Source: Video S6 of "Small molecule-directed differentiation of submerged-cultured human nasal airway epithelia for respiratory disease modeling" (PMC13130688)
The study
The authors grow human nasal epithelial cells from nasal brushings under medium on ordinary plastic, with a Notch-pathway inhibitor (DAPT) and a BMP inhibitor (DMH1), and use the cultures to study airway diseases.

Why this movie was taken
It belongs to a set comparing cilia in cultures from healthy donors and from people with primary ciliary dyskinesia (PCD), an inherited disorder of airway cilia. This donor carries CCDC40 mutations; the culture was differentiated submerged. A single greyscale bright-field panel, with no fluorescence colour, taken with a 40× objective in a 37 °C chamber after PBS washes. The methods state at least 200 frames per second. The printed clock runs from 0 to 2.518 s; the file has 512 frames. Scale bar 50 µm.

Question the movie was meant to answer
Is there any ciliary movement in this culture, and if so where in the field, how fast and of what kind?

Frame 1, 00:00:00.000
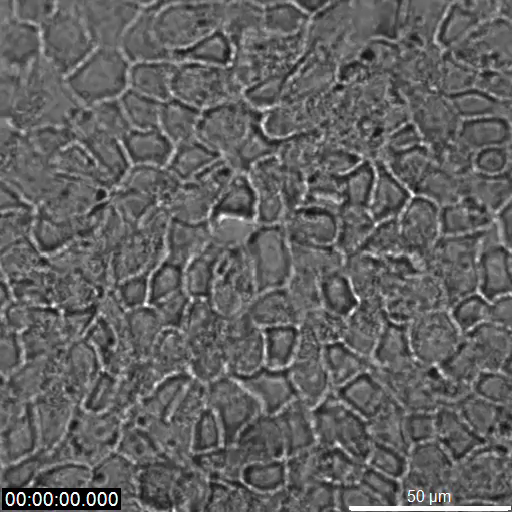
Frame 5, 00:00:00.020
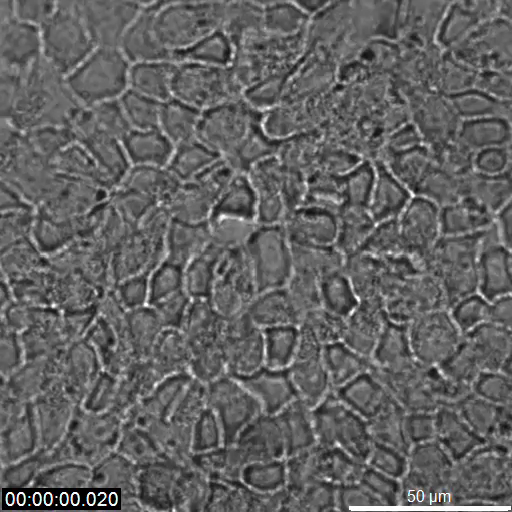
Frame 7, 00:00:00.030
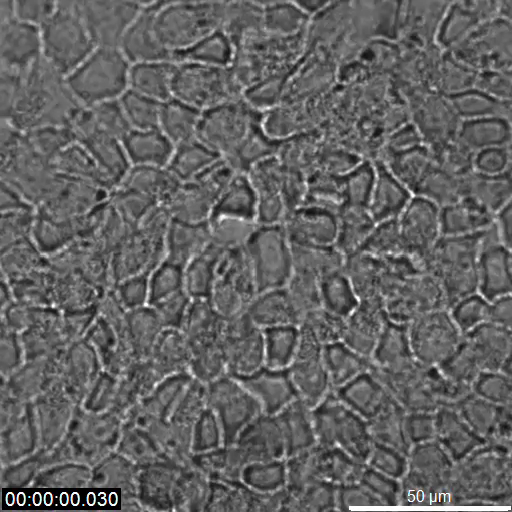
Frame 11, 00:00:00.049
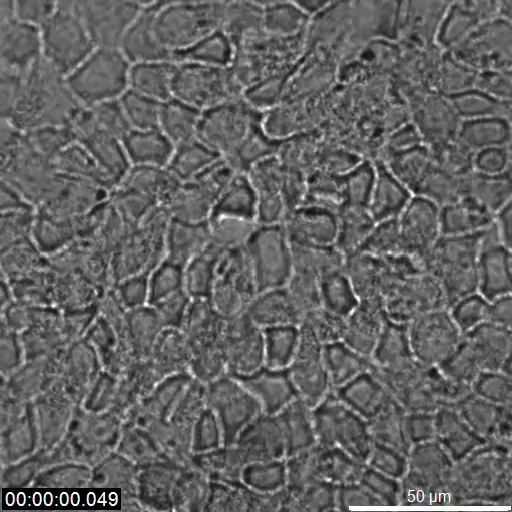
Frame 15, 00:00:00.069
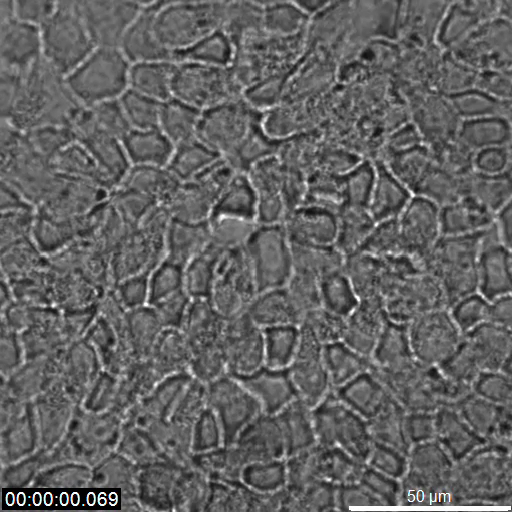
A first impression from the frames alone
CCDC40-mutant culture keeps a sustained beat at near-normal rate but with small excursion on few cells. The notes record rhythmic image change, mostly 7-13 Hz, with 1-3 µm excursions over about 3-4% of the field, steady from start to end. Borders and most stippled surfaces stay fixed. Loss of the 96-nm ruler is usually described as giving immotile or rapid, stiff, flickering cilia. Here rate and amplitude seem to be affected separately: the rate is near normal and the stroke is small. One inference is that remaining outer-arm dynein sets the pace while lost inner arms and nexin links limit the bend. Partly working CCDC40 protein could explain it equally well.

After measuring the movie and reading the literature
CCDC40-mutant cilia beat slowly, weakly and in patches
In one film of nasal cells from a patient with two truncating CCDC40 mutations, 19 small patches keep moving throughout, more slowly than in the healthy film and apparently with less sweep, which is largely what the paper and earlier work already say.

Airway cilia bend because dynein motors slide neighbouring microtubules. CCDC40 is part of the ruler that positions inner dynein arms and nexin links. The first reader saw a sustained beat of near-normal rate and small stroke on few cells, and proposed that rate and amplitude are affected separately. The near-normal rate came out wrong, and the tests that the mechanism needs (side views, dynein inhibition or ATP depletion, axonemal staining) could not be run.

The motion is real. After removing the slight shake of the field, 19 patches (2.3% of the area) move while their neighbours stay still; two DNAH5 movies show almost none, and HYDIN and healthy cultures far more. Median power is unchanged between halves, and 17 of 19 patches keep their peak within 1.6 Hz.

The rate is low. At equal threshold and window, the median is 8.3 Hz in 19 CCDC40 patches, 10.8 in 40 HYDIN and 18.3 in 54 healthy; 13 of 19 CCDC40 but 0 of 54 healthy patches are below 10 Hz. These are patches in one field per donor, so they do not compare donors. The paper's own plots, about 10 against 15 Hz or more, agree.

The weak sweep is supported less firmly. Patches are smaller and change less than in the other cultures, but only 1 of 6 viewed as kymographs gives a clean stroke, about 1 µm, and the smallest HYDIN stroke is similar. Automatic displacement failed. Short, sparse or defocused cilia would also look weak.

So both rate and visible motion are reduced in this field. The usual CCDC40-loss phenotype explains this best: both alleles, A83fs and Q619*, truncate the protein. Partly working protein is less likely but not excluded; the readthrough experiment does not settle it, since ELX-02 changed nothing and G418 stopped the beat with toxicity.

The paper reports partially motile CCDC40 cilia with lower frequency and maps the sparse motion in this very field, with a similar map in ALI culture. Stiffness, and reduced amplitude for the partner gene CCDC39, are described in PMC11274998. That cohort calls CCDC40 cilia rapid; this culture is slow, a modest difference that the source already plots.

What remains is a count. In the tubulin panel of this field, 17-28 of 46 cells placed by eye overlap motion, more than in any shifted control. A native-resolution overlay with side views is needed to learn whether the rest are truly still.

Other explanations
1. Fewer, shorter, immature or defocused cilia making the sweep look small: not tested, about 0.12 as main cause and may coexist.
2. Partly working CCDC40 protein: two truncating alleles make it less likely, but no protein stain was seen. The readthrough test does not decide it: ELX-02 left the rate unchanged and G418 took it to zero with toxicity. About 0.08.
3. Passive motion or vibration: unlikely overall (under 0.03). 18 of 19 windows have a spectral peak with prominence above 5, neighbours are still and DNAH5 movies are quiet. It stays open for the broad patch (59,288). ATP depletion was not done.
4. Rate kept while amplitude alone is lost (first reader): came out against it; 8.3 against 18.3 Hz here, about 10 against 15 Hz in the paper. About 0.03.

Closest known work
PMC13130688 (source, opened): same field, patchy motion, lower rate.
PMC11274998 (opened, by passages) is the nearest other paper: 51 people with CCDC39/CCDC40 variants; CCDC39 'uncoordinated, stiff beating patterns with a reduced beating amplitude', CCDC40 'stiff, rigid, and rapid flickery'; Ala83Valfs*84 in 18 of 33 CCDC40 individuals. Same: residual motion and, for CCDC39, small amplitude. Differs: rapid there, slow here. Left as new: only the count of tubulin-positive cells that move.
PMC3555958 (opened, whole abstract): CCDC39 and CCDC40 patients alike; no beat numbers.
PMC9981940 (opened, passages; sperm flagella): background.
PMC4562644 (search abstract only): Chlamydomonas pf7/pf8 lose N-DRC and several inner arms.
PMC3132183 (original CCDC40 paper): could not be opened. Raidt 2014 and Antony 2013 seen only as citations.

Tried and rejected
Repeated frames: none. Field vibration: removed; small 13 and 41 Hz lines in the still background lie far below patch power. Autocorrelation rate: unreliable here (median height 0.03). Window-gradient displacement: fails to separate this movie from a still one. Rates first taken at unequal thresholds (3 against 5); repeated at equal threshold and window with the same result. My first draft used the readthrough result against a partly working protein; Figure S6 does not support that use. My first draft gave healthy strokes as 4-7 µm and HYDIN as 2-3 µm; the panels show wider ranges. One HYDIN kymograph in a check missed the moving cell.

